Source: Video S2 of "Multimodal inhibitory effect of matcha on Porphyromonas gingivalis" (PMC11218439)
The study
The authors test how a water-acetone extract of matcha tea (ME) affects P. gingivalis, a Gram-negative oral bacterium linked to periodontitis, using growth, membrane, adherence and imaging assays.

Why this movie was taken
To watch bacteria directly, in real time, after ME is added. P. gingivalis ATCC 33277 (wild type) in PBS was left 5 min to settle on a glass slide, ME was injected through a needle, and the surface was scanned continuously by high-speed atomic force microscopy. There is no fluorescent marker; a fine tip scans the sample, and grey level in such images usually follows height (the paper does not state the scale). Single panel. The video caption gives ME at 0.1 mg/mL, but the figure legend citing this video says 1.0 mg/mL. No clock or scale bar is visible in the first and last frames; frame interval and field size are not stated. The first frame shows only a smooth grey gradient.

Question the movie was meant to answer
What, if anything, happens over time to the bacteria on the glass, including their positions and arrangement, after ME is added?

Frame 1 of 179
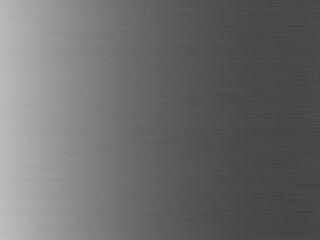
Porphyromonas gingivalis is a short, Gram-negative rod, roughly half a micrometre wide and a micrometre or so long. It has no flagella, so cells in buffer move only by settling, Brownian motion and flow, or, here, when the scanning tip pushes them. Its outer membrane carries lipopolysaccharide, gingipain proteases and, in strain 33277, abundant FimA and Mfa1 fimbriae, which in other work mediate attachment to surfaces and to neighbouring cells. PBS supplies no peptides for this anaerobe, so growth is unlikely to explain any change.

The experiment asks whether matcha extract alters how settled cells hold to the glass and to each other. Its catechins, such as EGCG, are known to bind proteins and disturb bacterial membranes, so cells might clump, detach, deform or lyse, or show no change.

At this moment no bacterium can be identified: the scan has only a smooth slope with fine scan-line streaks, and none of the rounded, cell-sized relief expected of attached rods. The tip is probably over bare glass or not yet tracking the surface, and the slope most likely reflects tilt or scanner background. The frame therefore cannot establish how many cells have settled, how they are arranged, or whether extract has reached them.

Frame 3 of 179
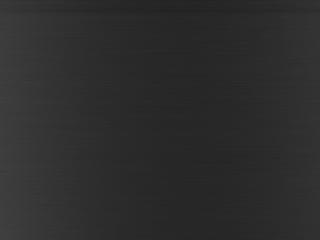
No bacterial response can be read yet: no rod-sized relief appears on the glass, so P. gingivalis attachment, clumping and damage all remain untested. Between the two scans, abrupt bands crossed the full scan width and then vanished, leaving a darker, nearly featureless field. Cells about a micrometre long should give bounded, rounded relief that persists across neighbouring scan lines. A disturbance filling whole lines, followed by a shift of the entire field, instead fits the tip or its baseline height changing, probably as the instrument engages the surface. Liquid moving during extract injection could also jolt the cantilever, but nothing here marks that moment.

The darkening should therefore not be taken as bacteria detaching or lysing, since none were resolved beforehand. This instability favours the earlier suggestion that the tip was not yet tracking the surface over truly bare glass, so settled cells could be present but undetected.

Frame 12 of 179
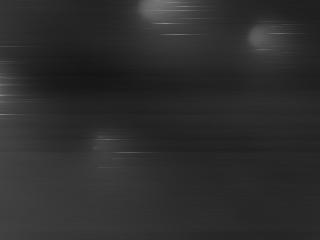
Four separate raised bodies, probably P. gingivalis cells, now rest on the glass, two of them cut off by the field edges. Their visible parts are spaced apart rather than clumped, giving the first view of how the cells are arranged, although the two cut bodies could have neighbours out of view. The field stayed blank until just before this scan, when broad, soft rises appeared; they then sharpened at roughly the same places. Cells sinking and sticking one by one should arrive at different times, so the tip probably came within reach of cells already there, which supports the earlier suspicion that cells were present but undetected.

The clearer bodies show one smooth face and bright streaks along the scan direction. A tall, soft cell can make the tip lose and regain contact on its far flank, though weakly tethered cells rocking under the tip could look similar. Their true outlines are therefore still uncertain, and nothing here can be credited to the extract, whose injection is not marked.

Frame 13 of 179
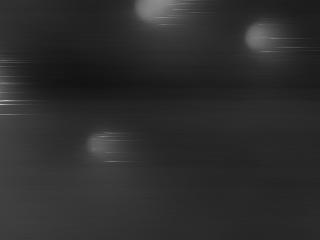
The bacteria are holding their places on the glass: all four bodies, including the two cut by the field edges, reappear where they were, with the same spacing. Cells this small would wander by Brownian motion if free in buffer, so they are probably tethered firmly enough to survive another pass of the tip. Fimbriae or other surface proteins could provide that hold, but the scan cannot show which.

The lowest body, previously little more than broken streaks, now has a rounded near flank like its neighbours. That strengthens its reading as a cell, and better tip tracking explains the change more simply than swelling or new attachment. The bodies still streak on the same far side, which favours the tip losing contact over cells rocking independently, though slight rocking remains possible. No clumping, detachment or collapse is visible, and extract exposure remains unmarked.

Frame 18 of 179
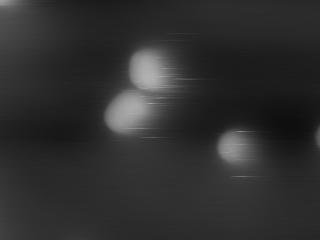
Two P. gingivalis cells lie side by side, touching or nearly so, while a third stays separate. The cells did not travel to this arrangement. The group shifted across the field together and then stopped, with the spacing between the pair and the single cell nearly unchanged, while other bodies passed out of view at the edges. That fits the operator or scanner moving the viewed area; independent crawling, drifting or detachment should have changed those distances. The body previously cut by the upper edge is apparently the lower member of this pair, whose partner had lain outside the view.

The two could be sisters left together after division, or cells joined through fimbriae or other surface proteins. The scan cannot separate these, and because their meeting was not seen, the pair is not evidence of extract-induced clumping. Both cells remain smooth and rounded, with no obvious collapse, and the extract's arrival is still unmarked. They provide a starting arrangement against which later contacts can be judged.

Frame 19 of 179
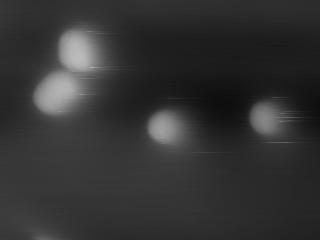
The bacteria are still holding their places on the glass, and what moved is the viewed area. Both members of the pair, the separate cell and the one previously cut by the edge all shifted by about the same distance in the same direction, so their mutual spacing is preserved. Independent drift, or cells being pushed by the tip, would have broken that pattern. The edge cell is now in full view and stands alone. Another body just enters at the lower edge, near where the lowest of the first-seen cells should lie, so neither needs to be a new arrival.

The paired cells keep their contact and orientation, which fits attachment to the glass, to each other, or both. They look slightly larger and more oval than the two rounder single cells, plausible for a short rod that varies in length, although the tip's own width broadens every outline. No cell shows collapse, swelling or detachment, so there is no visible extract response yet. One pair and two single cells in full view now form the baseline arrangement.

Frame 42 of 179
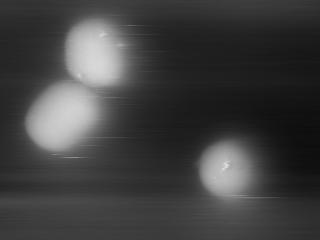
The P. gingivalis cells keep their arrangement, but small raised spots have now appeared on previously smooth surfaces. One spot sits on the upper paired cell near its contact with its partner, with others toward its far side, and an irregular spot lies on the single cell; the lower paired cell shows no clear one. They reappear at the same sites in successive scans, so they are probably material held on the envelope rather than tip noise.

The spots follow a brief disturbance across whole scan lines, which may be the extract injection, though it is not marked. Catechins bind proteins and could deposit as aggregates on fimbriae and other surface proteins; outer-membrane blebs or local damage are alternatives that height alone cannot separate.

The cells have not swollen: diameters and spacings all grew about one-and-a-half-fold, so the scan was zoomed in, which also excluded the other single cell. No new contact, detachment or collapse is visible.

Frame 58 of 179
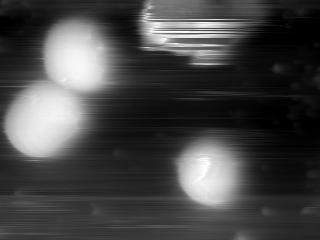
Material is now reaching the glass around the bacteria, while the three P. gingivalis cells hold their arrangement. A large, streaked body, about twice a cell's width, occupies an area that was empty after allowing for the small shared shift of view, so it is a genuine arrival. Its broken scan lines suggest loose attachment; it could be an extract aggregate, a cell cluster or a cell dragged by the tip. Small, low bumps also appear on the glass, probably deposited extract particles, though stronger contrast may reveal some that were already there.

Before this, the surface spots had spread: the lower paired cell gained one too, and the lone cell's spot lengthened into a ridge, so all three cells now carry raised material. The cells then broadened and blurred and largely recovered, while their spacing barely changed. Tip fouling explains that better than swelling, and suggests sticky material in the liquid. This makes the present interval at least as good a candidate for extract arrival as the disturbance I suggested earlier. No envelope collapse, detachment or new contact among these three cells is visible.

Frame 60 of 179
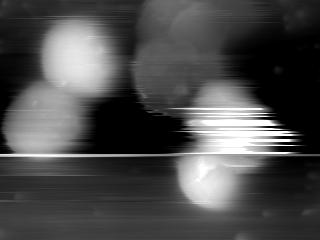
A large body is now joining the settled cells. The arrival has spread from the field edge into the gap between the pair and the lone cell, and it resolves into overlapping rounded lobes, each about one cell across. That outline suggests a cluster of P. gingivalis, but the lobes stand much lower than the upper paired cell on the same scan lines, so flattened or damaged cells, or an extract film, are equally possible. Growth is far too slow to fill empty glass within two scans.

The material is still rearranging. A streaked part that first lay below the lowest lobe left that spot, and a tall streaking body now lies against the lone cell. It is probably loosely held, moved by flow or pushed by the tip. Catechins bridging surface proteins could make cells sticky, but a clump formed elsewhere and simply landing looks the same.

The original three cells stay anchored. The lower paired cell's dimming follows scan-line baseline shifts, so it is not collapse. The lone cell's surface ridge persists, now beside the new contact.

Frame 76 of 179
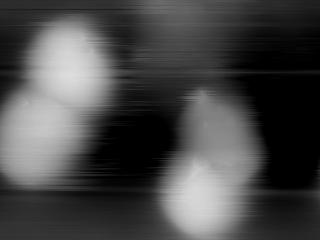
The new arrival has become a stable neighbour of the lone cell. The body that streaked under the tip settled within about three scans into an oval pressed against the lone cell's ridge, and it has held that contact since, although the flank facing the pair stayed jagged for several scans longer, as if not yet fully gripped. Its size and relief suit a P. gingivalis cell. Adhesion through fimbriae or catechin bridging could explain the hold, but so could simple wedging. The lone cell's ridge lies at the junction, so it may be sticky material, though it formed before the contact.

The lobed mass has stayed much lower than the upper paired cell in every clear scan, so its lowness is not a passing baseline error. Flattened or damaged cells, or an extract film, remain credible. Its lower margin receded early, leaving small rounded deposits.

The latest broadening affects every cell at once and hides the lobes and glass particles, as renewed tip fouling or poor tracking would. It is not evidence of swelling or loss of the mass. The original pair remains joined, with no collapse visible.

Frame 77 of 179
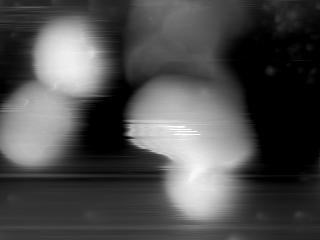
Another body, probably a *P. gingivalis* cell, has joined the cluster around the lone cell. Within one scan it fills glass that was empty between the original pair and the oval neighbour, lying against that neighbour and reaching toward the lone cell's ridge. Growth cannot act this fast, so it was carried in by flow, drift or the tip. Its smooth, rounded side looks like an intact cell, but its other side breaks into jagged, offset scan lines, as if it rocked or slid while being scanned, so it is probably not yet firmly held.

A second arrival at the same site makes a sticky contact more plausible, perhaps catechins bridging surface proteins, though already-settled cells could simply trap passing ones.

The original pair stays joined, apart from a small shift shared with the other cells. Its outlines have sharpened, and the low lobed mass and glass particles are visible again, supporting tip fouling or poor tracking rather than swelling or loss. No envelope collapse is visible.

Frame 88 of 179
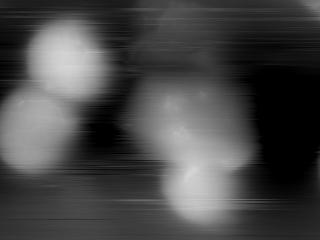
The newest arrival has been captured by the cluster rather than swept away. Its jagged, slipping flank smoothed within about two scans, and it has since stayed wedged between the oval neighbour and the lone cell's ridge. Small raised spots on its surface recur at nearly the same sites, so it now moves little under the tip. Adhesion through fimbriae or catechin bridging could hold it, as could simple trapping among neighbours.

Its upper part has also become lower relative to the lower paired cell on the same scan lines. The body probably rolled or sank into closer contact; flattening or envelope damage is possible, but no rupture is visible.

The original pair stays joined, and a further raised body, cell or aggregate, now persists at the far upper edge of the field. Every outline has blurred again and the glass particles have faded, which fits poorer tip tracking and is not evidence of swelling or particle loss.

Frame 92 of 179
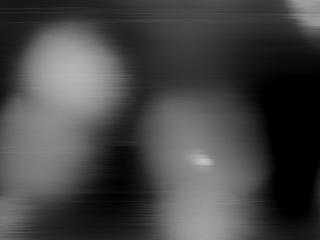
The cluster holds together through an abrupt disturbance, and sticky or loose material now shows at its core. In one scan a tall, jagged spot appeared on the cluster above the lone cell. It stayed put while shrinking to a smoother knob over the next three, so it was probably loosely held material, such as an extract aggregate or bleb, that settled, compacted or was partly swept off by the tip. A displaced lone-cell ridge is also possible, since that ridge is no longer resolved.

Another raised body now persists beyond the lower paired cell, on previously empty glass. It is probably another arriving cell or aggregate, but it is too cut off to identify.

The pair and cluster keep their order and contacts. All cells broadened and shifted together in the same single scan, with spacing stretched mainly across scan lines, so drift plus a fouled tip explains this better than swelling or fusion. The body at the far upper edge is more visible largely through that shift. No rupture is visible.

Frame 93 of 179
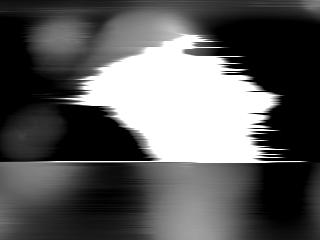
A tall mass, probably a clump of bacteria or a cell-extract aggregate, has abruptly landed on or been dragged over the cluster. It spans the formerly low ground between the pair and the cluster and rises far above the height range. Its ragged flanks suggest slipping under the tip or lost tracking, so its outline and composition are unreliable. A smoother, cell-like dome also appears beside the upper paired cell. Neither can be growth or swelling at this speed. Sticky catechin bridging could help a clump stick, but simple landing looks the same.

The two paired cells keep nearly the same centre-to-centre spacing, so they probably remain anchored. Their smaller, crisper outlines fit a changed tip and support fouling, not swelling, as the cause of their earlier broadening. The dark gap between them need not mean separation, because a very tall object can depress levelled scan lines.

The lower third still resembles the earlier arrangement beyond one sharp scan-line break, so this frame probably mixes the states before and after the event. The buried cells' fate is unknown.

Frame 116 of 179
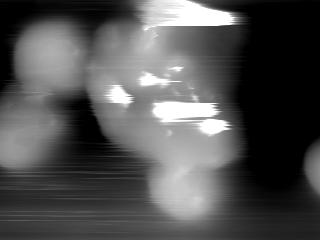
The bacteria are now gathered in a large, persistent aggregate that is still trading loose material. The tall core fluctuated for several scans, dropped sharply around frames 102–104, and broke into a few peaks that have been nearly steady since about frame 110. In the scans of the sharp drop, a second tall body arrived at the aggregate's upper end, where only low material had been visible, and the body at the far upper corner disappeared. That body may have been dragged across by the tip, although line levelling beside tall material could hide it. Another tall body lay beside the lower paired cell for about four scans (frames 96–99) and was then gone, so contact here does not always hold.

Beneath the core lies a continuous, lobed mass several cells across, whose smooth outer margin barely changed; the dome beside the upper paired cell is part of it. Catechin bridging or fimbrial adhesion could hold it together. A low bridge again links the original pair, so their dark gap was not separation. The rounded cell at the mass's lower end is the lone cell, at the same distance from the upper paired cell as before the tall mass landed. No cell visibly ruptures, but buried cells cannot be judged.

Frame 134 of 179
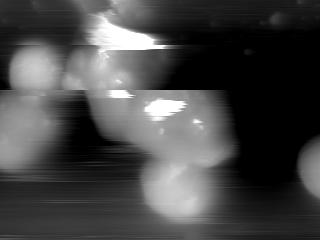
The large aggregate is holding together, and its cells are not shrinking or separating. The abrupt break across it comes from the scan being widened partway through. Above the break, the upper paired cell and its distances to neighbours shrink together to roughly two-thirds, while everything below keeps its former scale. The wider view shows the tall body at the aggregate's upper end joined to more lobed material beyond the former edge, and small, low deposits on the nearby glass. These probably lay out of view, so they are not evidence of new recruitment.

The core's tall peaks enlarged for a few scans, to about frame 121, then shrank steadily. Loose cells or extract deposits probably shifted before being compacted or swept off by the tip, though baseline changes could contribute. A small raised patch also persists on the margin facing the upper paired cell, perhaps adhering material.

The lone cell stays attached at the lower end, consistent with catechin bridging or ordinary fimbrial adhesion. No visible cell ruptures.

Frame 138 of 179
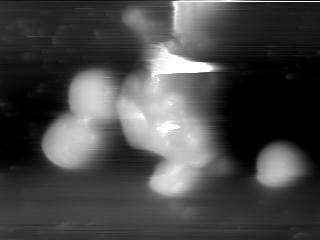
A loose body, probably a cell or small aggregate, briefly joined the junction between the large mass and the lone cell at its lower end. It appeared in frame 135 where the glass had been empty, rising as a smooth dome, but its far half was cut off at one scan line and it was gone by the next scan. The tip probably dislodged it, although it could have detached or drifted off. A low patch has stayed at the spot, perhaps deposit or torn-off surface material. Contact with the cluster therefore does not guarantee firm capture.

The aggregate itself holds. Its tallest core peaks shrank in the latest scan while its lobes stayed in place, consistent with more loose material being compacted or removed, though a baseline shift could contribute. The lone cell's shortening is probably distortion from the moving view, not collapse.

The wider, shifted view shows the original pair still joined and a smooth single cell standing apart. Its distance and direction from the pair match, within a few per cent, those of the single cell excluded by the earlier zoom. All four baseline cells have therefore kept their places: the aggregate formed around the lone cell and beside the pair, while the other single cell stayed unclumped. None visibly ruptures.

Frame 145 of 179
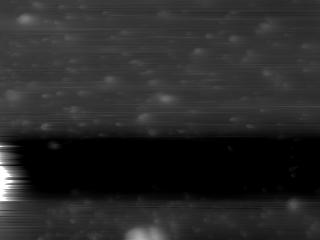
The bacteria have not left the glass: the viewed area has travelled past the aggregate onto neighbouring, mostly cell-free glass. On the way it revealed a second smooth pair, another clump with an oval cell against it, and a lone notched cell, now leaving at the lower edge. A ragged, tall body touches this second pair. Clumped and separate cells therefore coexist, but this region's earlier arrangement is unknown.

Before the first aggregate left view, its tall upper wedge vanished within one scan, exposing low, branching material, so loose matter was probably swept off. Jagged material then appeared between the original upper paired cell and the mass, but whether it stayed is unknown. The original pair kept its spacing up to that point.

Low deposits dot the open glass, perhaps extract particles or released membrane vesicles. The notched cell keeps the mark in its upper margin, possibly a groove or adhering material. No cell ruptures; the dark band probably reflects line levelling beside a tall object at the edge.

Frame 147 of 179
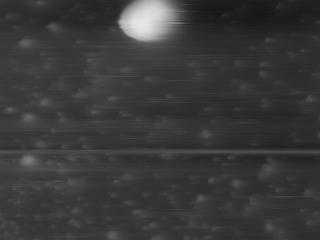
A separate *P. gingivalis* cell, or possibly a very tightly joined pair, remains on glass well away from the clumps. It enters from beyond the previous field, so it is not a new arrival, and the notched cell has simply passed out of view. Its surface is smooth and domed, with no collapse or neighbouring clump. The streaked far flank resembles earlier cells and probably reflects the tip losing contact, while the slightly rough near end could be adhering material or scan-line jitter.

The low deposits keep their mutual spacing while crossing the field together over two scans, so they are held to the glass rather than drifting. Extract particles, proteins or released vesicles remain possible; without a view of this area before exposure, their origin is unknown.

The dark band left along with the tall edge object, which strengthens the line-levelling explanation. The bacterial response is therefore patchy across the surface, with no rupture visible here.

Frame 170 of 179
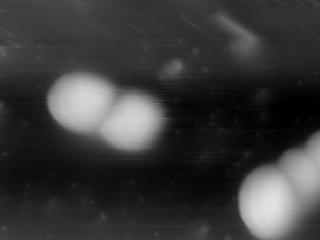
The bacteria are now seen as small contact groups scattered over the glass, not only in the large aggregate. The viewed area has kept travelling, passing single cells, touching pairs and a group of three with a tall knob of material. It now shows a pair joined at a narrow cleft and a row of at least three cells running out of view. These are newly viewed cells, not recruits. While the group of three was watched, its members kept their contacts, but a faint spot on one rose abruptly into a second knob in the last scan; a similar spot on a single cell lasted one scan, so loose material or tip jumps are likely.

A pair could be sisters left from one division, and one pair passed on the way had only a shallow groove, as in late division. A row of three or more needs further division without separation, or adhesion through fimbriae or catechin bridging. Without a view of these areas before exposure, the extract cannot be credited.

Every fully visible cell here is smooth and domed, with no collapse or rupture, so any clumping does not require visible lysis. Low deposits remain around them. The oblique tail on one low body parallels other streaks, so it is probably view-motion smear rather than a filament.

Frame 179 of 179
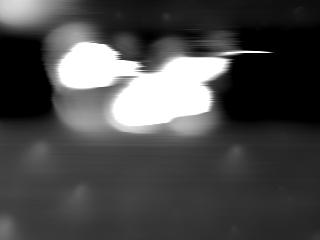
*P. gingivalis* also sits in a second kind of group: a large, stacked aggregate rising far above the single layer of cells. Rounded lobes, some about one cell across, ring its base, and tall material on top exceeds the height range, so cells or cell-extract material are probably piled on others. The viewed area travelled here, so its assembly was not seen, and it could even be an aggregate scanned earlier. Catechin bridging, fimbrial adhesion or landing as a ready-made clump all remain possible.

On the way, the row proved to be three cells, one briefly carrying a tall spot, perhaps loose material or a tip jump. Smooth single cells and pairs lay nearby, so clumping stays patchy. The thin streak follows the scan direction and is probably tip slip or dragged material, not a filament.

The movie directly shows bodies joining settled cells, with some held and others lost within one to a few scans. Without an untreated control, it cannot credit the extract. No rupture is visible, but buried cells cannot be judged.

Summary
*P. gingivalis* has no flagella, so in buffer it gathers only by settling, drifting or being pushed, then holding on through fimbriae and other surface proteins. Times are frame numbers, because no interval is given. Cells became visible by frame 12, probably once the tip tracked the surface. At frames 18–19, one touching pair and two single cells formed the baseline. Small raised spots marked two of three watched cells by frame 42 and the third soon after. From frames 57–60, a low, lobed mass reached empty glass. A cell-like body then settled against one single cell, the lone cell, and another joined at frame 77 and was held. At frame 93, a tall mass landed on, or was dragged over, this cluster. Its core fluctuated, fell sharply around frames 102–104 as a second tall body arrived at the upper end, and shrank further after frame 121; the aggregate persisted until it left view. Other arrivals were lost, one after frames 96–99 and one after frame 135. The view then travelled across single cells, pairs, groups of three and, at frame 179, a stacked aggregate. Those groups were not seen forming. No rupture was visible.

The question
The movie answers the question partly. In one watched area, bodies arrived at frames 57–60, 77 and 93, and an aggregate built up around the lone cell and beside the pair. The baseline cells did not crawl together: at frame 137 the pair, the lone cell and the other single cell had the same relative positions, within a few per cent, as at frame 24. The aggregate therefore grew by recruitment. Clumping was patchy, because that other single cell and small groups elsewhere stayed apart (frames 138–175). This fits extract-promoted aggregation, but injection is unmarked, the dose is inconsistent, and no untreated control is shown; the companion movie (Video S1) also used extract. There, three cells kept their places and gathered no clump. Wild-type *P. gingivalis* also auto-aggregates in shaken buffer without extract (PMC4593637), and settling, flow or tip dragging could contribute. The movie cannot show whether cells died, and buried cells cannot be judged.

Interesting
1. Spots appeared on the cells before clumping, and arrivals gathered beside the lone cell's ridge. In Video S1, labelled 1 mg/mL, smooth cells became far more densely granular, so raised surface material recurs in both extract movies. It could be a catechin–protein deposit or membrane blebs; EGCG deposits on an *E. coli* outer-membrane porin (PMC7221614). Its appearance is certain; its role in sticking is a guess, since the granular cells in S1 did not clump. Buffer-only injection, fimbria-deficient mutants and adhesion-force mapping would test it.

2. Some arrivals were held (frames 76–88), but others were lost within about four scans (frames 96–99) or one (frame 135). Capture may require contact time or a particular surface patch, though the tip may simply have knocked those bodies away. Confidence is low. Optical microscopy without a tip, under controlled flow, could measure how long contacts last with and without extract.

3. The lobed mass stayed much lower than the upper paired cell along the same scan lines (frames 59–82). It could be flattened or damaged cells, or an extract film. Its lowness is fairly certain; its identity is not. Stiffness mapping with membrane-integrity dyes, followed by electron microscopy of the same area, would distinguish these.

